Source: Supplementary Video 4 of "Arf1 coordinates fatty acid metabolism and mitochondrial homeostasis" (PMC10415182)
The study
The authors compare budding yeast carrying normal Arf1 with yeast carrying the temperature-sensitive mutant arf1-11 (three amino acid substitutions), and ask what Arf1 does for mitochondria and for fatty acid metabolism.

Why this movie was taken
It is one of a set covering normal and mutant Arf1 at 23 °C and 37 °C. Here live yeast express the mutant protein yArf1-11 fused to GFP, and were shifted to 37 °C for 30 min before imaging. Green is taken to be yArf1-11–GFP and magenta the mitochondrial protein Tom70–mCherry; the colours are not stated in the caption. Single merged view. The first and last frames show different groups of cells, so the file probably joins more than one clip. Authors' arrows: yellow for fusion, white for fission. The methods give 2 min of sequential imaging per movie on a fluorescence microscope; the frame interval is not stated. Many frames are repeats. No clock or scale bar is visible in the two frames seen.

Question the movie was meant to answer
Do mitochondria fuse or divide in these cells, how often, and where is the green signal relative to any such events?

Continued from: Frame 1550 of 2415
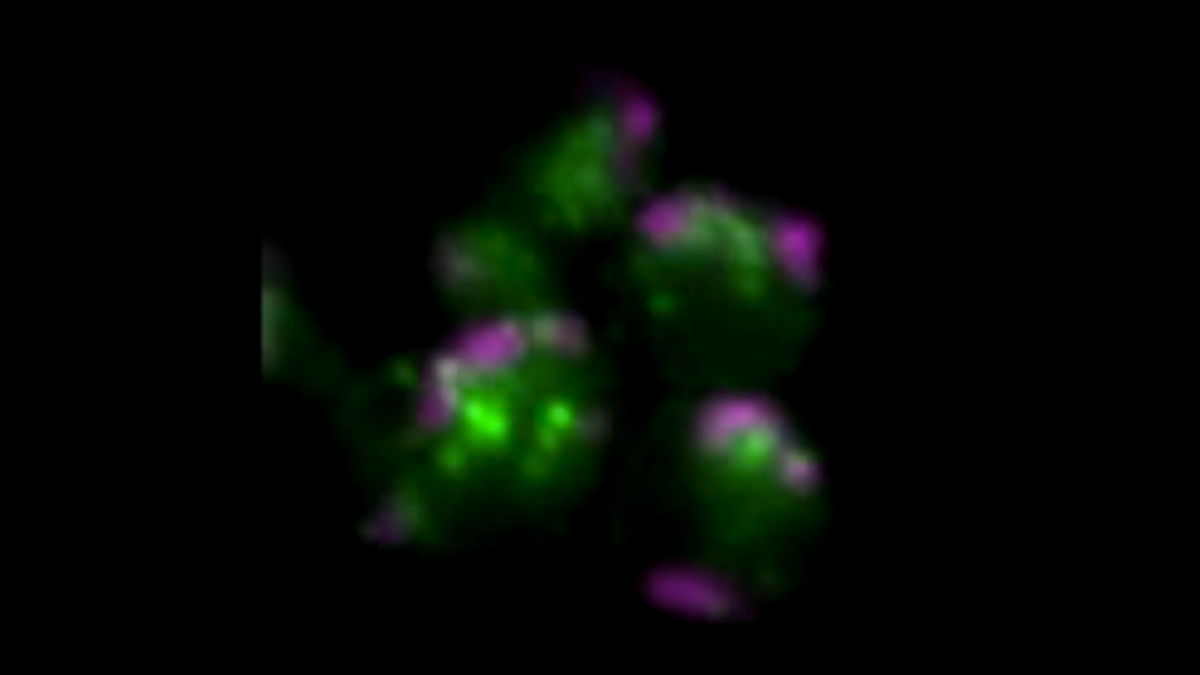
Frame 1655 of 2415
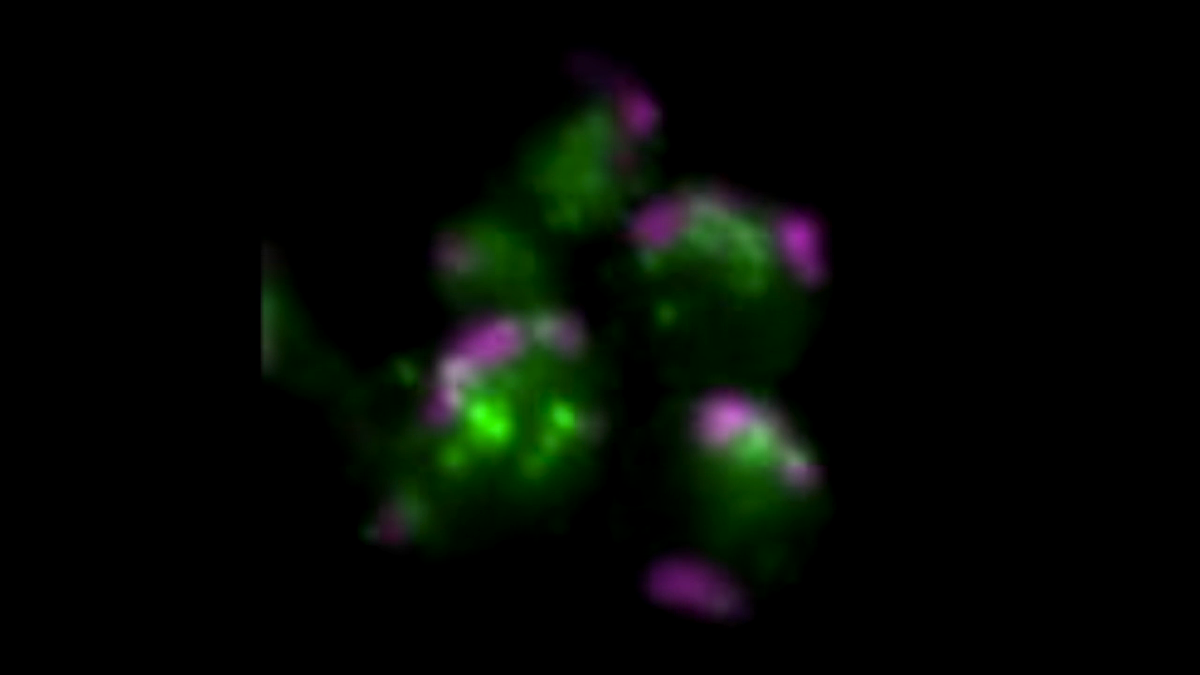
The mitochondria neither fuse nor divide visibly here; what moves is a small Arf1-11 compartment. In the upper cell of the right-hand pair, a punctum lies deeper in the cytoplasm at first, then a broader one appears just beneath the left mitochondrion, stays nearby, and a compact punctum ends up farther in. This could be one mobile Golgi or endosomal element, or different puncta crossing the focal plane. Either way, that mitochondrion keeps its shape, so passing proximity does not trigger an event, and not all Arf1-11 membrane is as static as the central cell's patches.

The central cell's followed pair remains two lobes with Arf1-11 overlapping between them: lasting apposition, not demonstrated fusion.

In the lower right-hand cell, the main Tom70 body brightens and Arf1-11 covers the stretch toward its small neighbour. The Tom70 bridge between them fluctuates but is no weaker at the end than at the start, so there is no sign of constriction, and Arf1-11 lying over the narrow stretch has not led to division here.

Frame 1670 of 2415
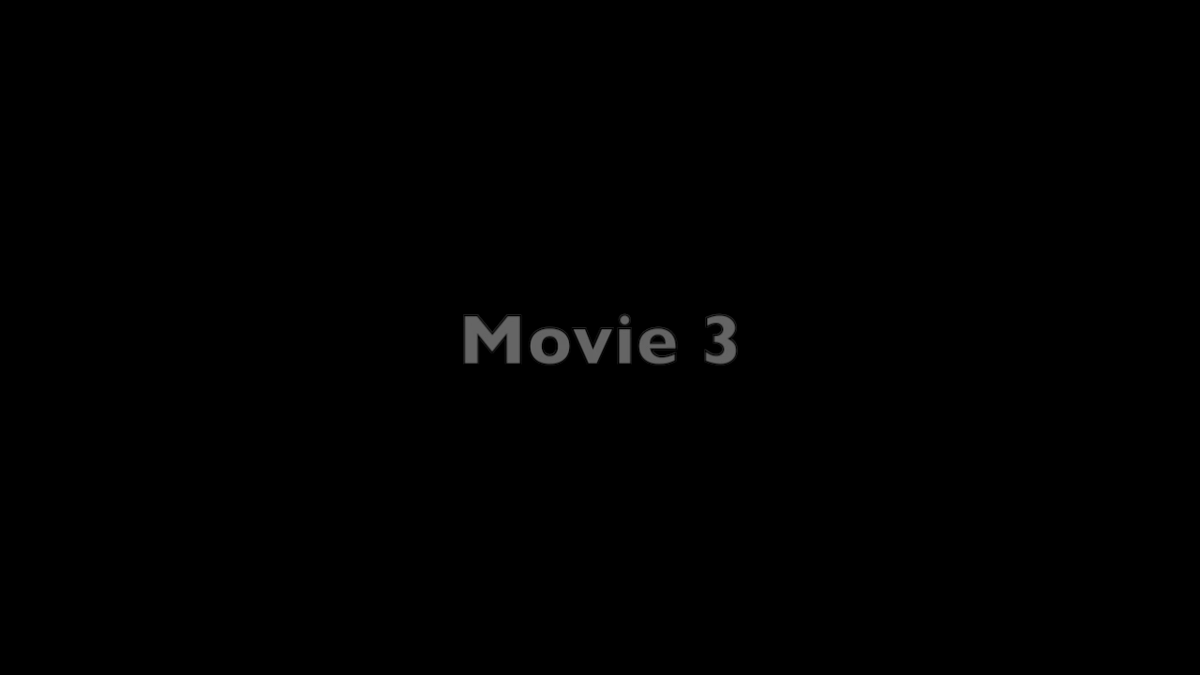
The second group of cells leaves view here, replaced by the title card for a third recording, so the loss of Tom70 and Arf1-11 is an edit and says nothing about the organelles.

That recording closes without a demonstrated fusion or division, and the authors placed no arrow in it. The central cell's two mitochondria stayed apposed with Arf1-11 overlapping between them, and the bridge between the two bodies in the lower right-hand cell neither thinned nor parted. What it did establish is that arf1-11 cells at 37 °C can hold mitochondria as cortical rods and arcs, and that an arc can shorten into a compact body without visibly shedding a fragment.

The probable fusion in the first recording, with Arf1-11 away from the junction, therefore remains the best event. The third recording needs its own baseline; a clear division there would be the first sign that fission operates in these mutant cells.

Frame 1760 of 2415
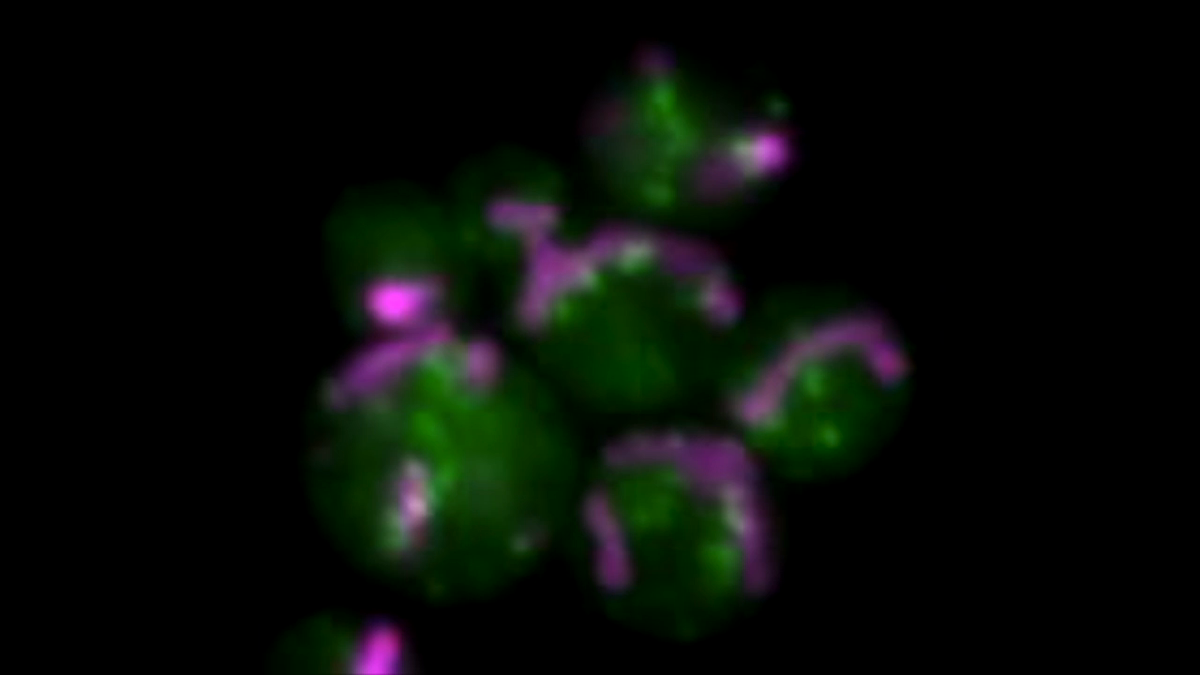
The third group of arf1-11 cells keeps the most extended mitochondria so far, so 37 °C has not collapsed the organelle in every cell. Tom70 traces long, nearly continuous arcs under the cortex in three cells. The upper middle cell's arc seems to branch and continue toward a small neighbour, possibly a bud inheriting mitochondria, though overlapping cells could look the same. Compact, intense bodies in other cells show how much the form varies, perhaps through differing severity or tubules seen end-on.

Arf1-11 is partly diffuse and partly in puncta, several along the inward-facing side of the arcs. These may be Golgi elements beside mitochondria or Arf1-11 on the outer membrane; overlap cannot distinguish them.

Two gaps are worth following. In the large cell, Arf1-11 lies between the cortical rod and a small rounded body; in the lower right cell, a short rod is separated from the arc with no bright Arf1-11 between them. This baseline shows neither fusion nor fission.

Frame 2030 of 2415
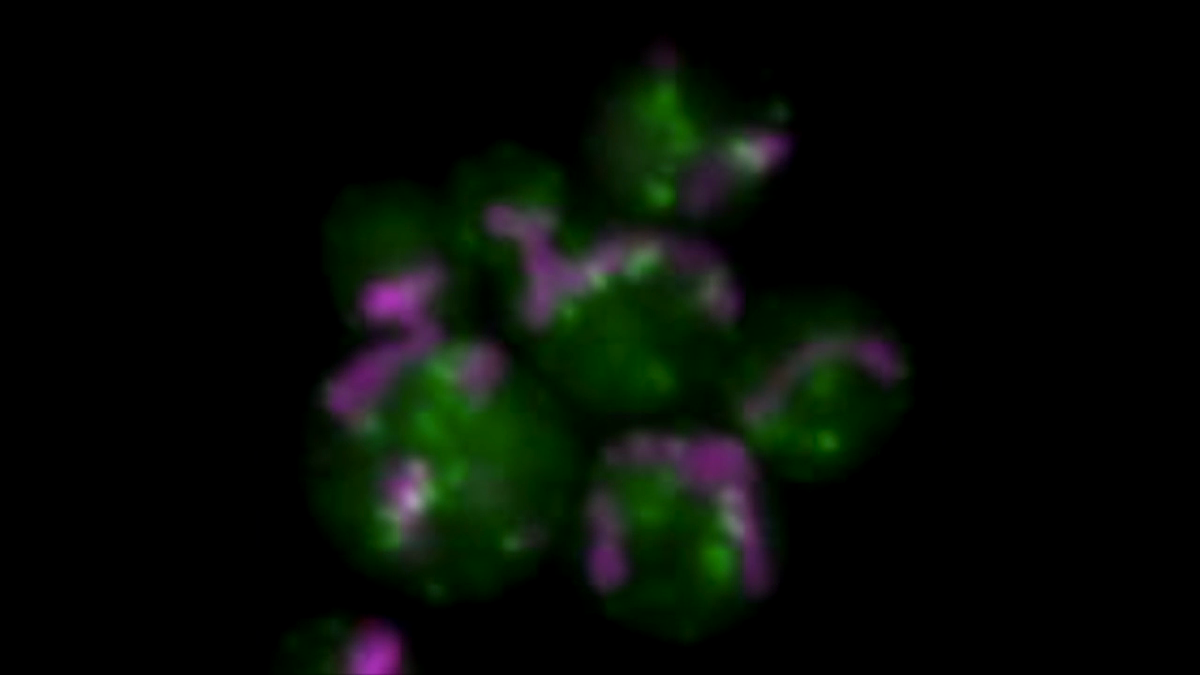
The mitochondria mostly hold their arcs and gaps, so these arf1-11 cells can keep extended, cortex-associated tubules at 37 °C throughout this stretch, with no clear fusion or division. Tom70 weakens to different degrees across the cells while Arf1-11 hardly changes, and the rightmost arc falls to about a third before partly returning. That unevenness suits a drifting focal plane better than bleaching alone or breakage.

Against this background, the upper left cell's compact Tom70 body dims and puts out a short arm. A folded tubule opening out would do this, so some globules may be reversible folds, although tilt could mimic it. In the large cell, the rod thickens at its outer end while its other tip narrows toward that neighbour. Tom70 signal bridges the two at about the same relative strength from start to end, either blur between close bodies or a thin link; only a shared bud neck would allow continuity, and none is established.

The large cell's rod and rounded body stay apart with Arf1-11 still between them, so its presence does not by itself bring about merger. In the lower right cell, the short rod's upper half fades without releasing a fragment. Arf1-11 puncta remain along the arcs' inner side, suggesting stable apposition.

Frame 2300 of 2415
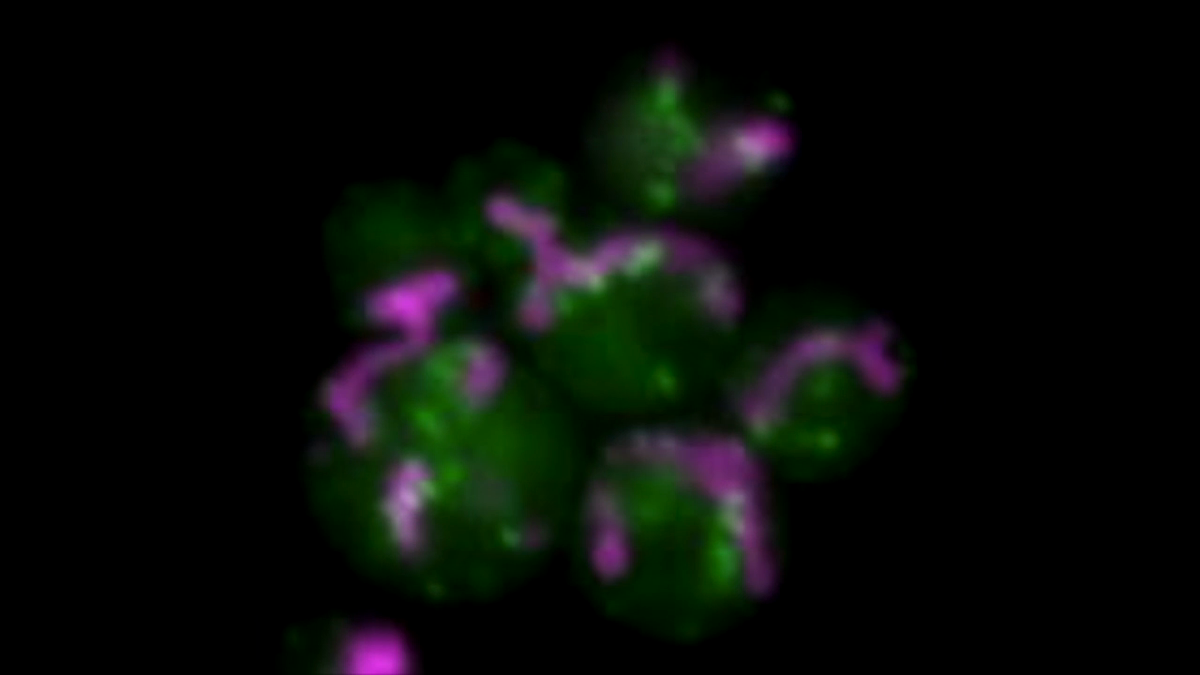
The mitochondria lengthen and bend, most clearly where the large cell meets its upper left neighbour. The neighbour's Tom70 body broadens, then late in the interval shapes a stalk that runs without a clear gap into the large cell's rod. This is reshaping rather than a new join: the Tom70 bridge between them is no stronger relative to the rod than when the interval began, and no approach or docking was seen. If the two are mother and bud, one tubule may thread the neck; overlap across two cell walls remains possible. No Arf1-11 punctum is evident at that link.

At the same time the rod's outer end slims and hooks down along the cortex, and the same cell's deeper body stretches into a rod with Arf1-11 still overlapping it. Tom70 brightens again across the whole group while Arf1-11 stays level, so the earlier dimming was mainly focus, and some of the apparent lengthening may be tubules returning to the focal plane. The rightmost arc's end now looks forked, and the lower right cell's short rod fades and recovers without dividing. The rod and rounded body flanking Arf1-11 remain apart.

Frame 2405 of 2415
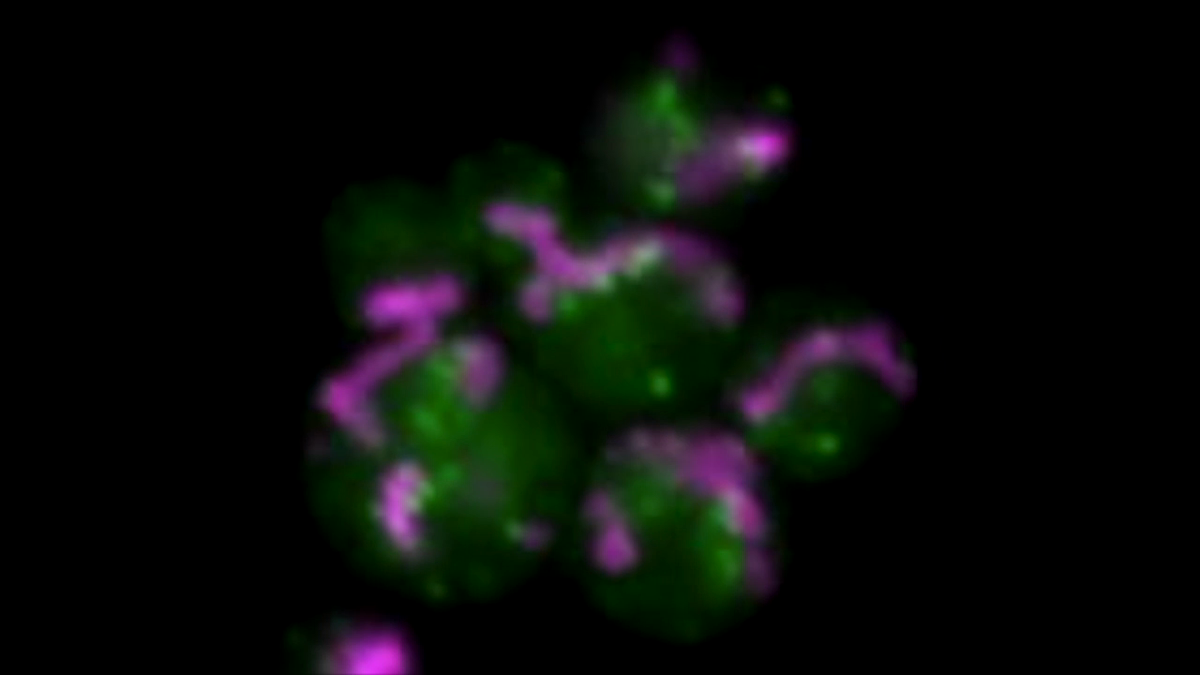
The mitochondrial link between the large cell and its upper left neighbour holds while both ends are reshaped. The neighbour's Tom70 body flattens into a rod, and the stretch joining it to the large cell's arc becomes straighter and slimmer. That would suit a continuous mitochondrion threading a bud neck, but two mitochondria lying close on either side of a cell boundary would also keep a lasting bridge of signal, and no neck is resolved. No Arf1-11 punctum marks the link.

The rightmost arc loses its forked end and becomes a smooth hook, so the fork was probably a fold or focus effect rather than a lasting branch. In the lower right cell, the arc's long limb dims near its lower end only at the close. This could be early constriction or tilt, and no fragment separates.

Arf1-11 stays along the arcs' inner sides. Across the three recordings, the first clip's pair remains the best fusion candidate and no division is established. These short clips cannot give rates or show what normal Arf1 would do.

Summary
Yeast mitochondria are shaped by Fzo1/Mgm1-driven fusion, Dnm1-driven fission and attachment to the cortex. The file joins three recordings of arf1-11 cells at 37 °C, each of 44 distinct images, or about 2.7 s apart if each covers the stated 2 min.

In the first (frames 275–915), Tom70 marks globules and small spheres. The marked pair stays apart through 545, touches and parts before lasting contact by 815, and by 915 is one short rod, while Arf1-11 stays at the end away from the junction. This is probably at least outer-membrane fusion, but the clip ends before the joined body can be tested. A dim Tom70 strand between the large body and the upper sphere parts after 545.

In the second (1010–1655), mitochondria are cortical rods and arcs. One arc draws back into a compact body by 1550 without visibly shedding a fragment, and a central pair stays apposed without proven merger.

In the third (1760–2405), long cortical arcs persist. Tom70 dims and recovers across the group while Arf1-11 stays level, mainly focus drift. A Tom70 bridge between two neighbouring cells is there from the start and is reshaped into a stalk by 2300. Arf1-11 remains in puncta and patches, many beside mitochondria. Title cards separate the recordings.

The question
The movie answers partly. One fusion is probable: the marked pair at frames 275, 815 and 915, the only event the authors mark. The 1280 joining candidate lacks a visible approach and docking, and the 2300 link is not a new join. No division is established: the parting strand (545–815) is near the detection limit, and the limb that dims at 2405 shows no separated fragment. Few cells and short clips give no reliable rate, and missing fission is not proof of a block. In the companion recordings of normal Arf1 at 37 °C, and of arf1-11 at 23 °C, the authors mark both fusion and fission, so the absence of fission arrows here suggests that division is rarer in the mutant at 37 °C without measuring it.

Arf1-11 lies beside the fusing pair but not visibly at its junction. It overlaps the 1280 candidate and lies between bodies that stay apart (1760–2300), so its presence neither marks nor suffices for an event. By contrast, in one companion clip a normal Arf1 punctum sits where the authors mark a fission.

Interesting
First, some globules may be folded or contracted tubules rather than fission products: an arc compacts by 1550 with no loss of total Tom70, and a compact body puts out an arm by 2030. Depolarized mammalian mitochondria round up without fission [PMC5762872]. Confidence is moderate for the arc and low for the arm, which appears during focus drift. Fast three-dimensional imaging with a matrix marker, with and without Dnm1, would test it.

Second, Arf1-11 may occupy two kinds of compartment: patches that stay put, several against mitochondria, and at least one apparently mobile punctum (1655). The patches could be lasting contact sites, altered Golgi or aggregates. Confidence is moderate for their persistence and low for their identity. Golgi, endosome and Hsp104 markers, plus photobleaching recovery, would separate these.

Third, mitochondria that look separate may be joined by threads too thin to see steadily: a globule stretches an arm and leaves a dim strand (275–815), and the Tom70 bridge between neighbouring cells (1760–2405) could be a mitochondrion threading a bud neck. Confidence is low for both. Matrix photoactivation on one side, with a septin marker for the neck, would show whether either pair is continuous.

